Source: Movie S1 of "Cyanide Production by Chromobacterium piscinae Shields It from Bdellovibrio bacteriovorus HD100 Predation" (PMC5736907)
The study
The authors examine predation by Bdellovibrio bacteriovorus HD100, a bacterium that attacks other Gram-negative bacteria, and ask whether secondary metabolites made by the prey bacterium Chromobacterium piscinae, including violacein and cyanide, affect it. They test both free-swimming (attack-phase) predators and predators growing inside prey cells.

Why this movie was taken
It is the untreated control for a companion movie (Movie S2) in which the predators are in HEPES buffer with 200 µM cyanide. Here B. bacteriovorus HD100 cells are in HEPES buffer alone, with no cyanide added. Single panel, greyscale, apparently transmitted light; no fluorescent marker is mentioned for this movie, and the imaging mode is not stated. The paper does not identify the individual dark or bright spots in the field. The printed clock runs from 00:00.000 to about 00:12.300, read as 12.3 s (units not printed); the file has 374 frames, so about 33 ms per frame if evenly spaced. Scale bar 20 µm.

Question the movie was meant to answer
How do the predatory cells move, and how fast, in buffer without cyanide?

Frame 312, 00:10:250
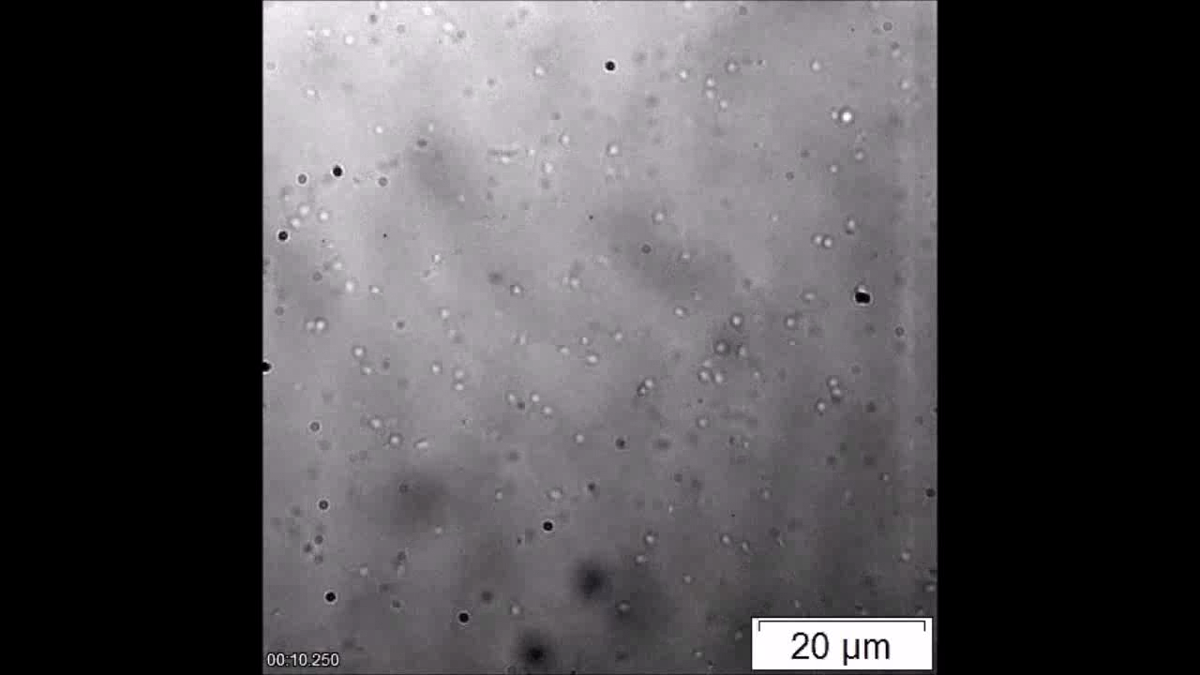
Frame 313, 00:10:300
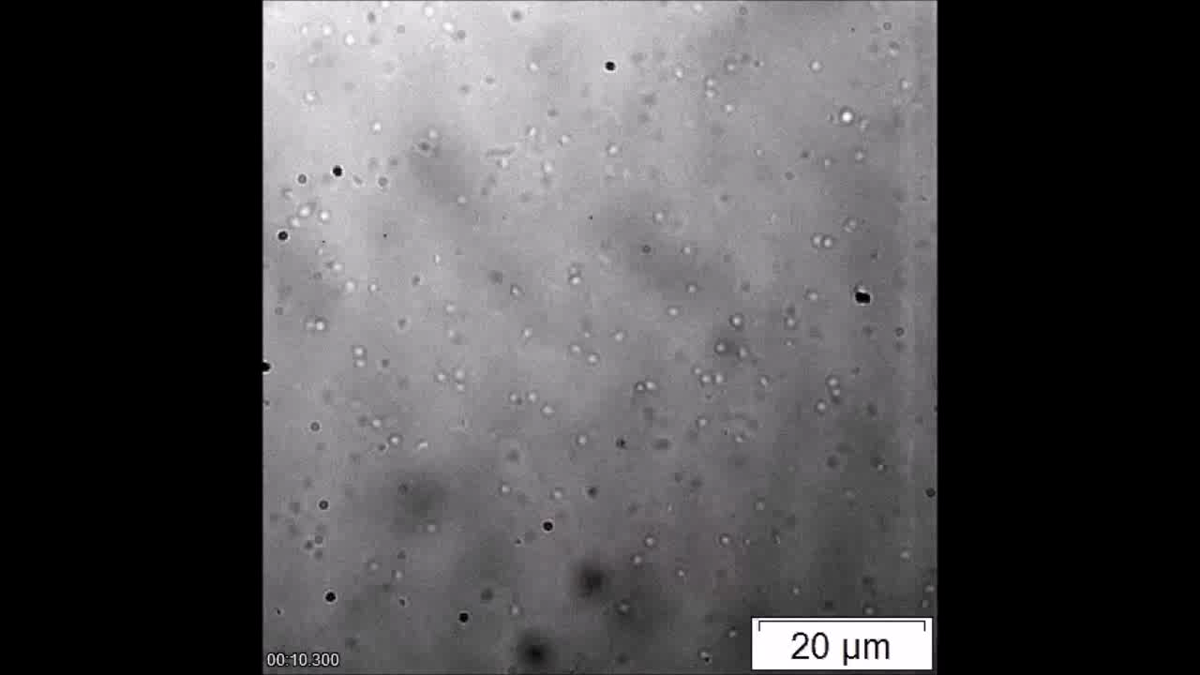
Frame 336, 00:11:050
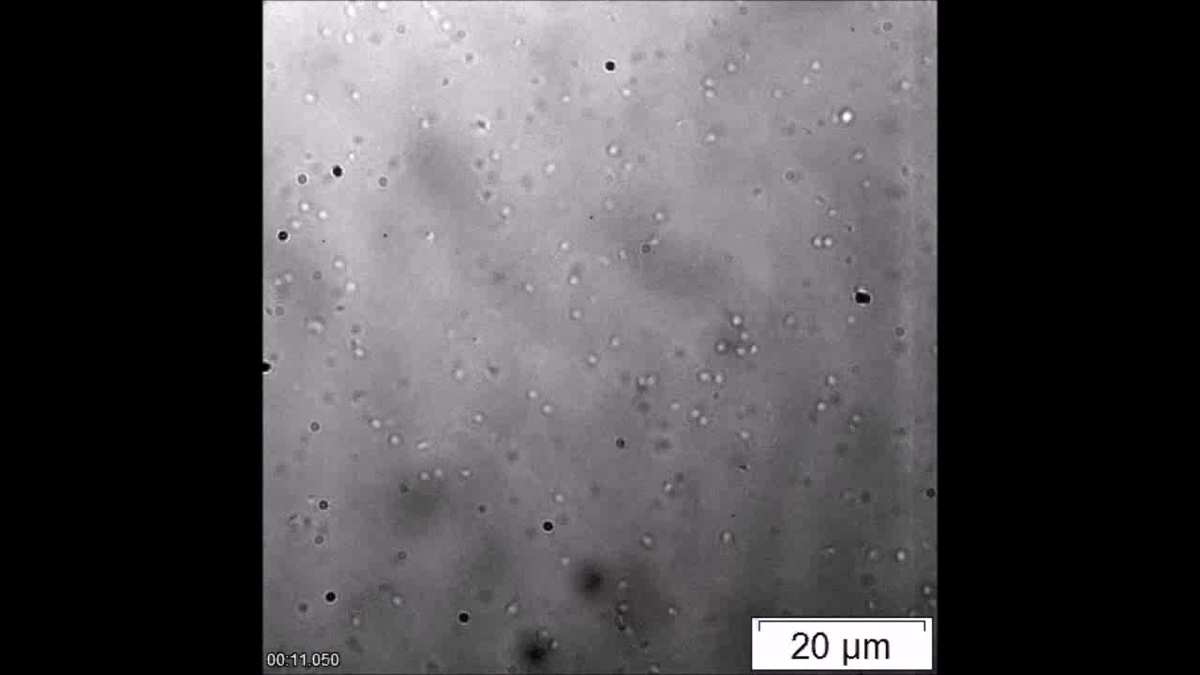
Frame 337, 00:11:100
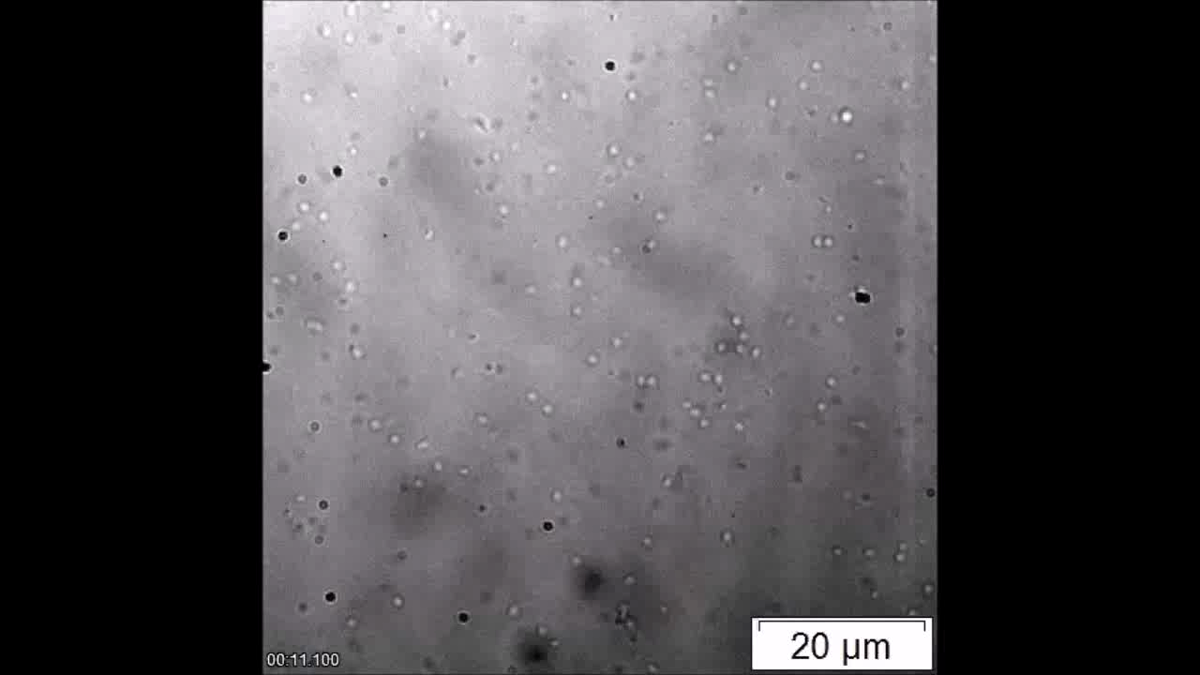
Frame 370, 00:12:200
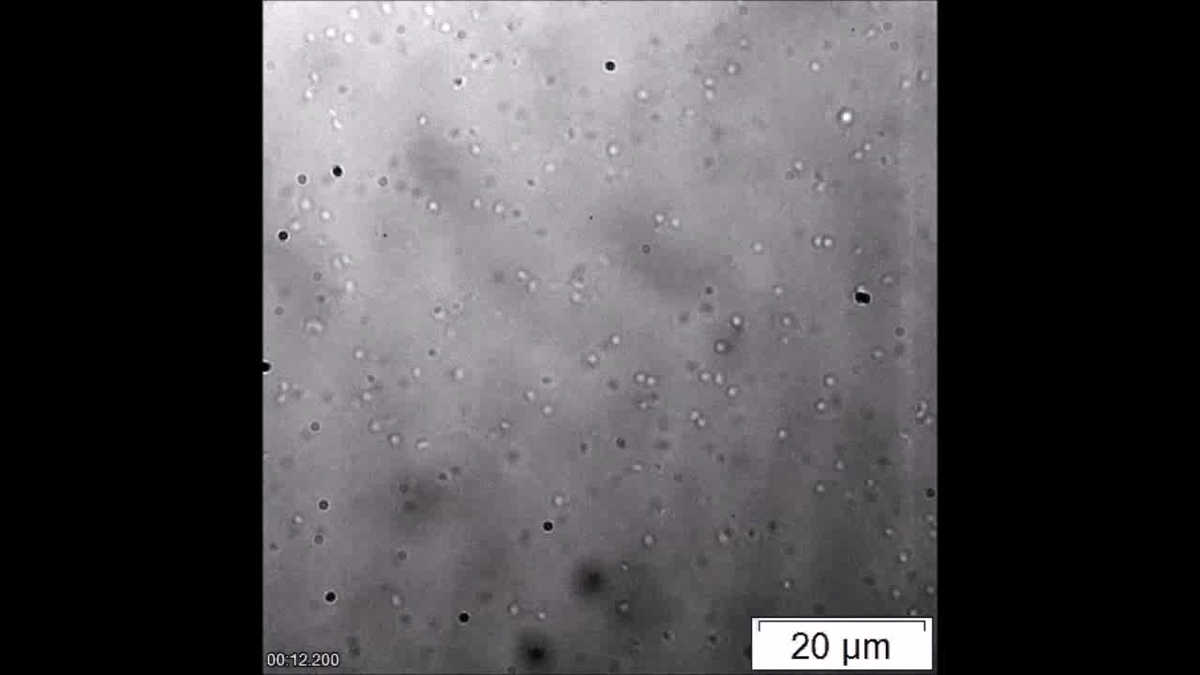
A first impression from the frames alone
Newly resting predators stop beside already held bodies, forming lasting doublets late in the clip. Seen: two bodies that were mostly single in the sampled frames each have a close neighbour near the end. One has a partner in every sampled frame from about 10.15 s to 12.3 s, and the body below it has one from about 10.5 s to 12.3 s. Centre spacing is about 1-1.5 µm, judged from the contact sheets and scale bar. Another body lies at about the same place beside the neighbouring held pair at 11.55, 11.9, 12.2 and 12.3 s, although the notes report a gap near 11.8 s. Earlier, a cell stayed beside the right-hand pair from about 7.8 to 11.0 s. The notes treat these gatherings as chance encounters, but lasting for seconds at contact distance is more than a pass. Inference: a held cell, or the sticky patch under it, may capture neighbours through cell-cell adhesion, shared adhesive residue or slower flow beside an obstacle. A more speculative option is that some held bodies are residual prey and the neighbours are predators in reversible early attachment. A sticky patch or chance in a crowded field could also explain it, and late starts cut off the residence times.

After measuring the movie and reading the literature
Swimming predators briefly stop beside stationary ones
In one 12-second movie, 5 of 23 swimmers that stopped for about a second or more did so within 2.4 micrometres of a body already stuck in place, too few to show that stuck bodies catch them.

The movie shows predatory bacteria swimming among bodies that stay fixed. The first reader noticed swimmers stopping beside fixed bodies late in the clip and suggested that a fixed cell may capture its neighbours.

The stops are real. At full rate (247 distinct images, 50 ms apart) one swimmer lingers below a fixed body, touches it at about 10.0 s, swings to its left, and a partner is there to the end. A second arrives at about 10.5 s beside the body below and stays. Both pairs sit about 1.4 µm apart. An earlier visitor stayed from about 7.75 to 10.9 s. The third late body has no gap near 11.8 s but lies 2.2-2.9 µm from its neighbour, so it is not in contact. Swimmers cross the first pair at 11.4-11.7 s, so its partner may have been exchanged.

That fixed bodies cause the stopping is not established. I compared every new stop with where moving swimmers were at the same time, masking dust. Of 23 stops of a second or more, 3 lay within 1.6 µm of a fixed body where 0.55 was expected (p 0.018), and 5 within 2.4 µm where 2.44 was expected (p 0.09). With a 0.5 s or 1.5 s minimum the excess is not significant (p 0.26, 0.21). Two of the three close stops prompted the question. Implanted stops were found nearly as well beside fixed bodies as elsewhere.

Other signs are mixed. Stops near fixed bodies last no longer, a weak test on five stops. Fixed bodies are not clustered within 2.2 µm once dust is masked, though a hint appears within 3 µm late in the clip (p 0.05). Partners wobble together in one pair but not the other. The cyanide movie has only four new stops and cannot help.

The likeliest account is that swimmers pause briefly at the surface, and in a crowded field some pauses fall beside a neighbour. Weak capture by adhesion, residue or flow is not excluded; the cause is untested. Nothing identifies a fixed body as prey.

The paper uses this movie for mean speed; the passages read and all four figures do not address pauses or pairs. Reversible attachment with help to spatial neighbours is described in Pseudomonas, and short reversible contact with prey in Bdellovibrio. I found no report of attack-phase predators stopping beside one another, but the search was limited. Longer recordings on uniform glass with labelled predators and prey would settle it.

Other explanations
1. A held cell captures the newcomer by cell-cell adhesion or shared residue (about 17%). For: close excess at 1 s (3 of 23 against 0.55); B's fixed bearing and shared wobble. Against: no shared wobble in A, no longer stay, no clustering within 2.2 µm. B's shared wobble may come from fitting overlapping blobs.
2. Slower flow or hydrodynamic trapping beside an obstacle (about 12%). For: A's newcomer lingers and swings round the host. Against: one event; most approaches are brief. Flow was not measured.
3. Sticky patch of glass (about 8%). For: would place host and newcomer together. Against: no clustering within 2.2 µm; glass treatment not found in the passages read.
4. Held bodies are residual prey, newcomers in reversible attachment (about 3%). For: such attachment is known. Against: hosts and newcomers look alike and the movie is described as predators in buffer alone. No label, so untestable.
5. Different swimmers passing at the sampled moments: not supported for B or the earlier visitor, present at full rate. A partner swap in A at 11.4-11.7 s stays possible.

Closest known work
Nearest: PMC7042694 (passages opened). Pseudomonas aeruginosa attachment is mostly reversible, and in PAO1 secreted polymer can promote attachment of spatial neighbours. Same: brief stops, neighbour help. Differs: species; lineages followed for hours. Left as new: only the description of a few second-long stops by Bdellovibrio beside held bodies; neighbour help is not shown here.
PMC4237445 (passages opened): Bdellovibrio attaches reversibly to potential prey for a short recognition period. Differs: the partner is prey.
PMC3983030 (passages opened): Bdellovibrio swims in liquid and glides slowly on surfaces. Differs: not about stopping beside other cells.
PMC5155295 (passages opened): P. aeruginosa near glass shows curved runs and pauses. Differs: species, no neighbour test.
PMC6232129 and PMC10482364 (passages opened): predator attachment to prey, and a review; the passages do not mention predators stopping beside one another.
The searches were not exhaustive.

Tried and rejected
A low-threshold detector gave over 1,000 mostly transient segments and was dropped. A null from all unlinked detections within 1.6-1.8 µm gave 3 of 25 against 2.9; it may include false detections beside held bodies, so linked swimmers were used instead. Unmasked linked null: 3 of 25 against 1.0, p 0.08.
Held bodies first looked strongly paired (13 pairs within 2.2 µm against 3.2), but this included halos of dust fixed in both movies; masking removed it.
One upper-left stop was counted twice in a check and merged in a check. A check crashed and was rerun as a check. The third body was first judged by eye to settle at 11.55 s; measurement finds a spot from 11.3 s.
Several thresholds, durations and distances were tried without correction, so p about 0.02 is weak.

